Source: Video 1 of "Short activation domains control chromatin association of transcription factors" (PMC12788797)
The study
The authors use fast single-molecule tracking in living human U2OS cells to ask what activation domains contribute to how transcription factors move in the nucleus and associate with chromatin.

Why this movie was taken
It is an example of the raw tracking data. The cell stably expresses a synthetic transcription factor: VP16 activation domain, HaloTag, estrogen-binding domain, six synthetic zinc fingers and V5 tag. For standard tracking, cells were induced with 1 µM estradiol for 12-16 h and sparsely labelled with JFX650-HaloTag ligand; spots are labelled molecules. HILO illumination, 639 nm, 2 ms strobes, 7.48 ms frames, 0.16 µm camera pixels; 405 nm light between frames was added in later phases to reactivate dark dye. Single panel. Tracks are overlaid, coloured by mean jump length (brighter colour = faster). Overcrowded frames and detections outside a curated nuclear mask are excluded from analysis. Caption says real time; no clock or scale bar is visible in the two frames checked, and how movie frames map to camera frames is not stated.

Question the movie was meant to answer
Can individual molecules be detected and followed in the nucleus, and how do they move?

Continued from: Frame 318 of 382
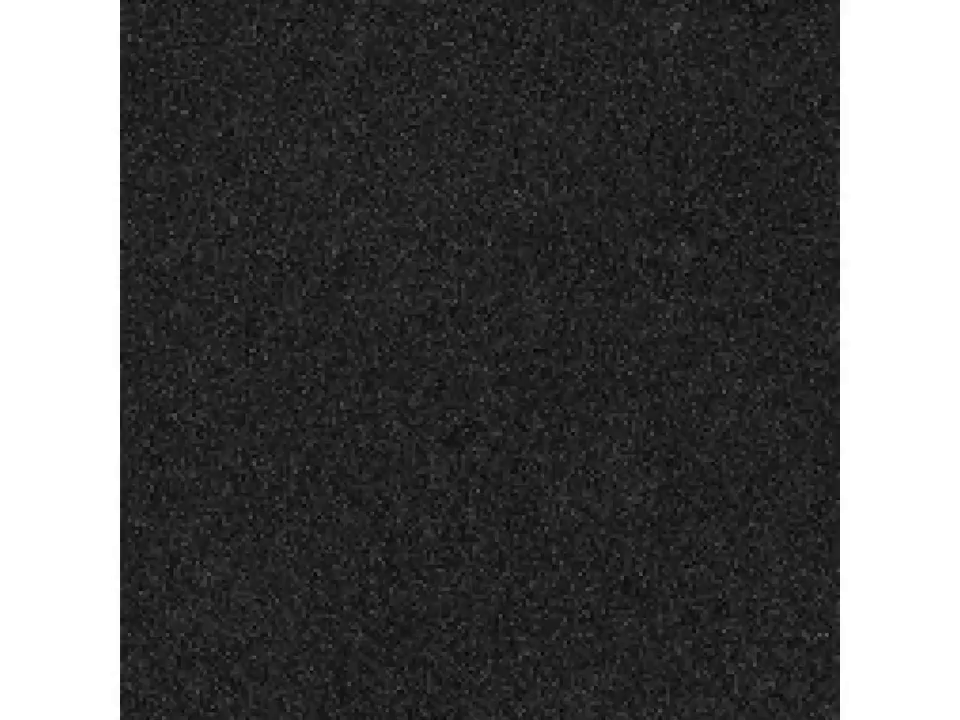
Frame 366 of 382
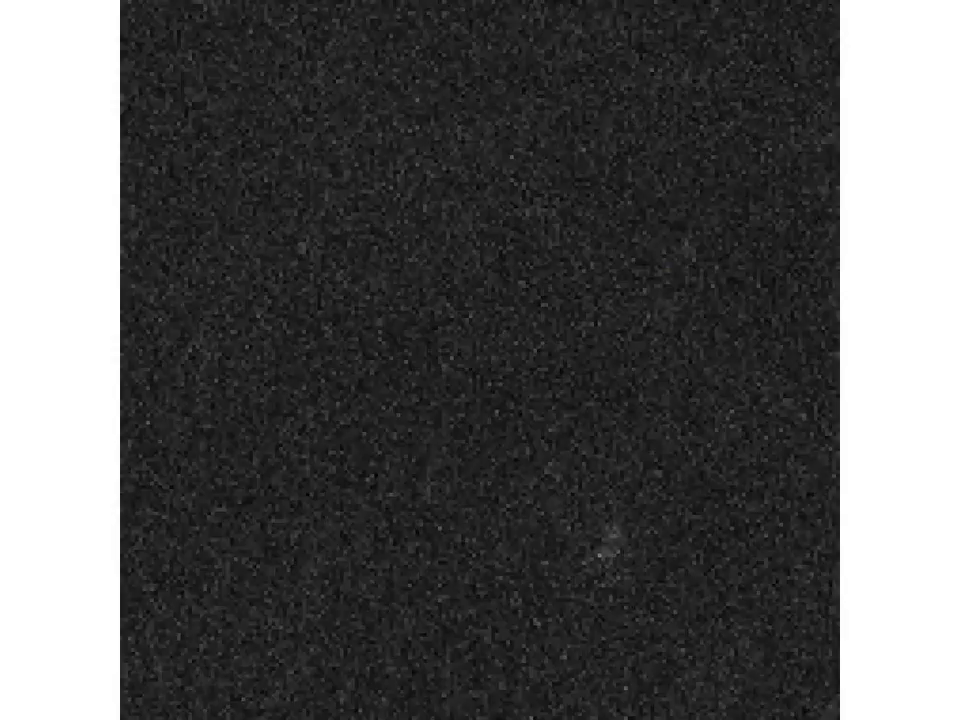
The factor remains at the inner upper-right site, which is now almost the only place where a molecule can be followed. It is dim from frame 318 to 340, apart from occasional weak detections, but stays above its surroundings. It then brightens in the same place at 341-348 and again at 353-365, with slow tracks drawn repeatedly. Its average position differs by less than about 0.2 µm from that of frame 1, so the occupancy spans about 2.7 s at one exposure per frame. Frame 366 catches the molecule in a brief dim spell: it is clear at 365 and much weaker one frame later. Such a drop is too sudden for chromatin carrying it out of focus, so the dye is the likelier cause; release cannot be judged from one frame.

Elsewhere detections are sporadic. Because signal has been thinning since the start, bleached or dark dye explains this better than a general release from chromatin; unlabelled and dark factor would be invisible here whatever it is doing. The molecules seen to the left at 350 and lower down at 366 are several micrometres apart, so they are probably different ones. The lower one is broad and uneven, consistent with a molecule out of focus, perhaps also moving during the strobe.

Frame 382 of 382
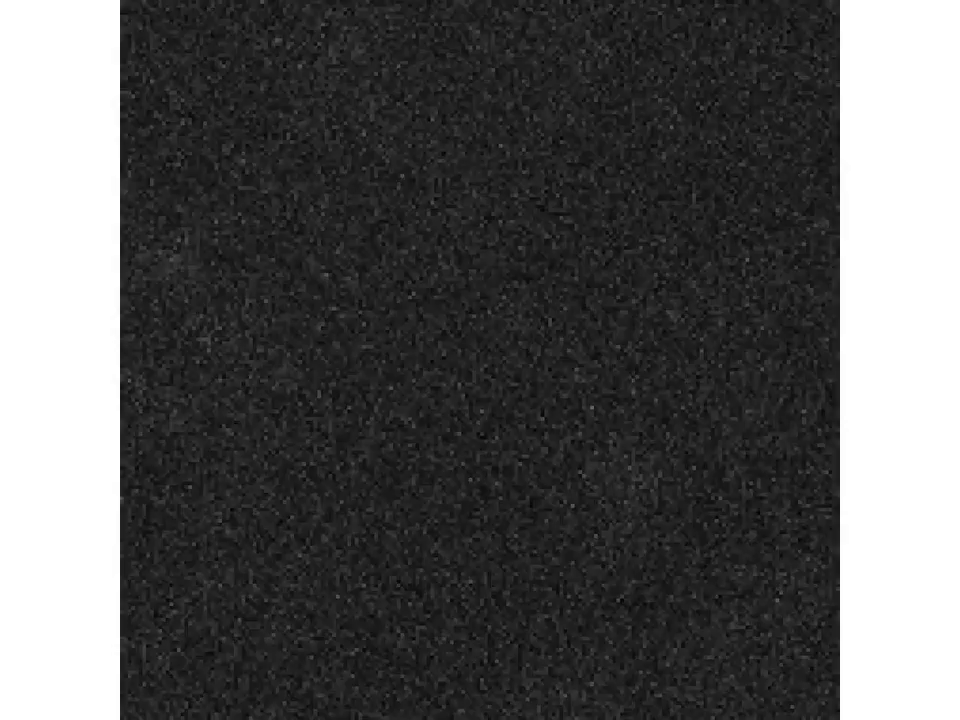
The factor's longest-held molecule is finally lost, while mobile ones still pass through. The inner upper-right site is bright again at 367-369, one frame after the dim view at 366, which supports a flickering dye on a molecule that stayed in place. From 370 to the end the signal there falls to background, which no earlier stretch did, so its occupancy spans frames 1-369, about 2.75 s at one exposure per frame. Bleaching, a longer dark state or release could each end it, so this is a minimum and, if successive molecules were involved, not one binding event.

At 375 a molecule appears about 2 µm from that site and comes to within about 1 µm by 378, in jumps of 0.2-0.6 µm. Since it approaches rather than leaves, it is more likely a different, diffusing molecule than the one just lost. In the upper centre, a bright molecule with a faster track moves about 0.8 µm from 375 to 377 and is gone by 378, consistent with diffusion through focus. The broad lower molecule probably wanders more than 1 µm before disappearing.

No molecule is clear at 382, most likely because dyes are dark, bleached or out of focus. The movie supports mixed mobility, but only comparison with factors lacking VP16 can show what VP16 contributes.

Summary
The synthetic factor combines six DNA-reading zinc fingers with a VP16 activation domain. After estradiol treatment, it is probably mostly nuclear, alternating between diffusion and chromatin contact. The movie lasts about 2.9 s if each frame is one camera exposure.

About a dozen molecules are detectable at the start. A central molecule holds its place through frame 45 (0.33 s), probably attached to chromatin, then is lost in one step. A mobile molecule left of centre jumps about 0.3 µm per frame through frames 86-102, and others cover 1-2 µm in a few frames, consistent with diffusion through focus.

The inner upper-right site is occupied from frame 1 to 369 (about 2.75 s). It flickers, but between bright spells its signal stays above background until frame 370, when it falls to background. One bound molecule with an unsteady dye is simplest, though successive molecules could also use the site. A second, dimmer site about 2.7 µm below is lit repeatedly in the same place. Elsewhere detections become sporadic, more likely through dark or bleached dye than release from chromatin.

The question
The movie answers the question largely. Individual molecules can be detected (frame 1) and many can be followed: the central molecule to frame 45, and the inner site at 223-259, 281-317 and 341-369, show the confinement expected of chromatin association. Shifts of about 1 µm or more over several frames, at 35-44, 86-102 and 150-166, show diffusion, with intermediate behaviour between. Many brief, single-frame appearances remain of uncertain identity.

Tracks fall within an area about 21 by 17 µm, and most bright molecules without tracks lie toward or beyond its edge. That fits the nuclear mask, although no nuclear boundary is visible. The movie gives no reliable bound fraction or residence time, its diffusion estimates rest on single tracks, and without a factor lacking VP16 it cannot show what the activation domain contributes.

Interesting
1. One site is occupied almost throughout. It could hold a stably bound molecule with an unsteady dye, or attract successive molecules. I favour the first, with moderate to high confidence, because signal persists between bright spells and the site itself moves only 0.1-0.2 µm. Red light can drive JFX650 into a dark state that violet light reverses (PMC11723585), but in bacteria under other conditions it did not photoswitch (PMC11301680). Dye stuck to a surface can also look immobile (PMC3774629), although slow shifts of the site argue somewhat against this. Compare blinking with HaloTag-histone H2B under identical illumination, then track sparse molecules with longer exposures and test zinc-finger mutants.

2. The molecule just outside that site roams over about 0.8 µm in frames 132-170, is nearly still from 172, and vanishes at 196. It may pass from repeated brief contacts to firmer binding, or sit on chromatin whose mobility changes; in other cells, bound factors and H2B switch between two low-mobility states (PMC10954219). The roaming is large for chromatin alone, so I lean toward the first. Confidence is low because this is one molecule and replacement is possible. Simultaneous tracking of a nearby labelled DNA locus would separate these.

3. Some molecules fall between bound and free. In U2OS cells, molecules indistinguishable from H2B move below about 0.15 µm²/s and mobile ones at 1-10 µm²/s (PMC11723585). Here the upper of the pair left of centre (frames 8-21), the roaming outer molecule and the slow one at 96-119 come out at roughly 0.3-0.9 µm²/s, whereas the lower of the pair, at 2-3 µm²/s, is an ordinary mobile molecule. Brief nonspecific DNA contacts or coactivator-bound complexes could produce the intermediate class. Confidence is low from so few tracks. Compare diffusion distributions for HaloTag alone, zinc-finger mutants and coactivator-binding VP16 mutants.

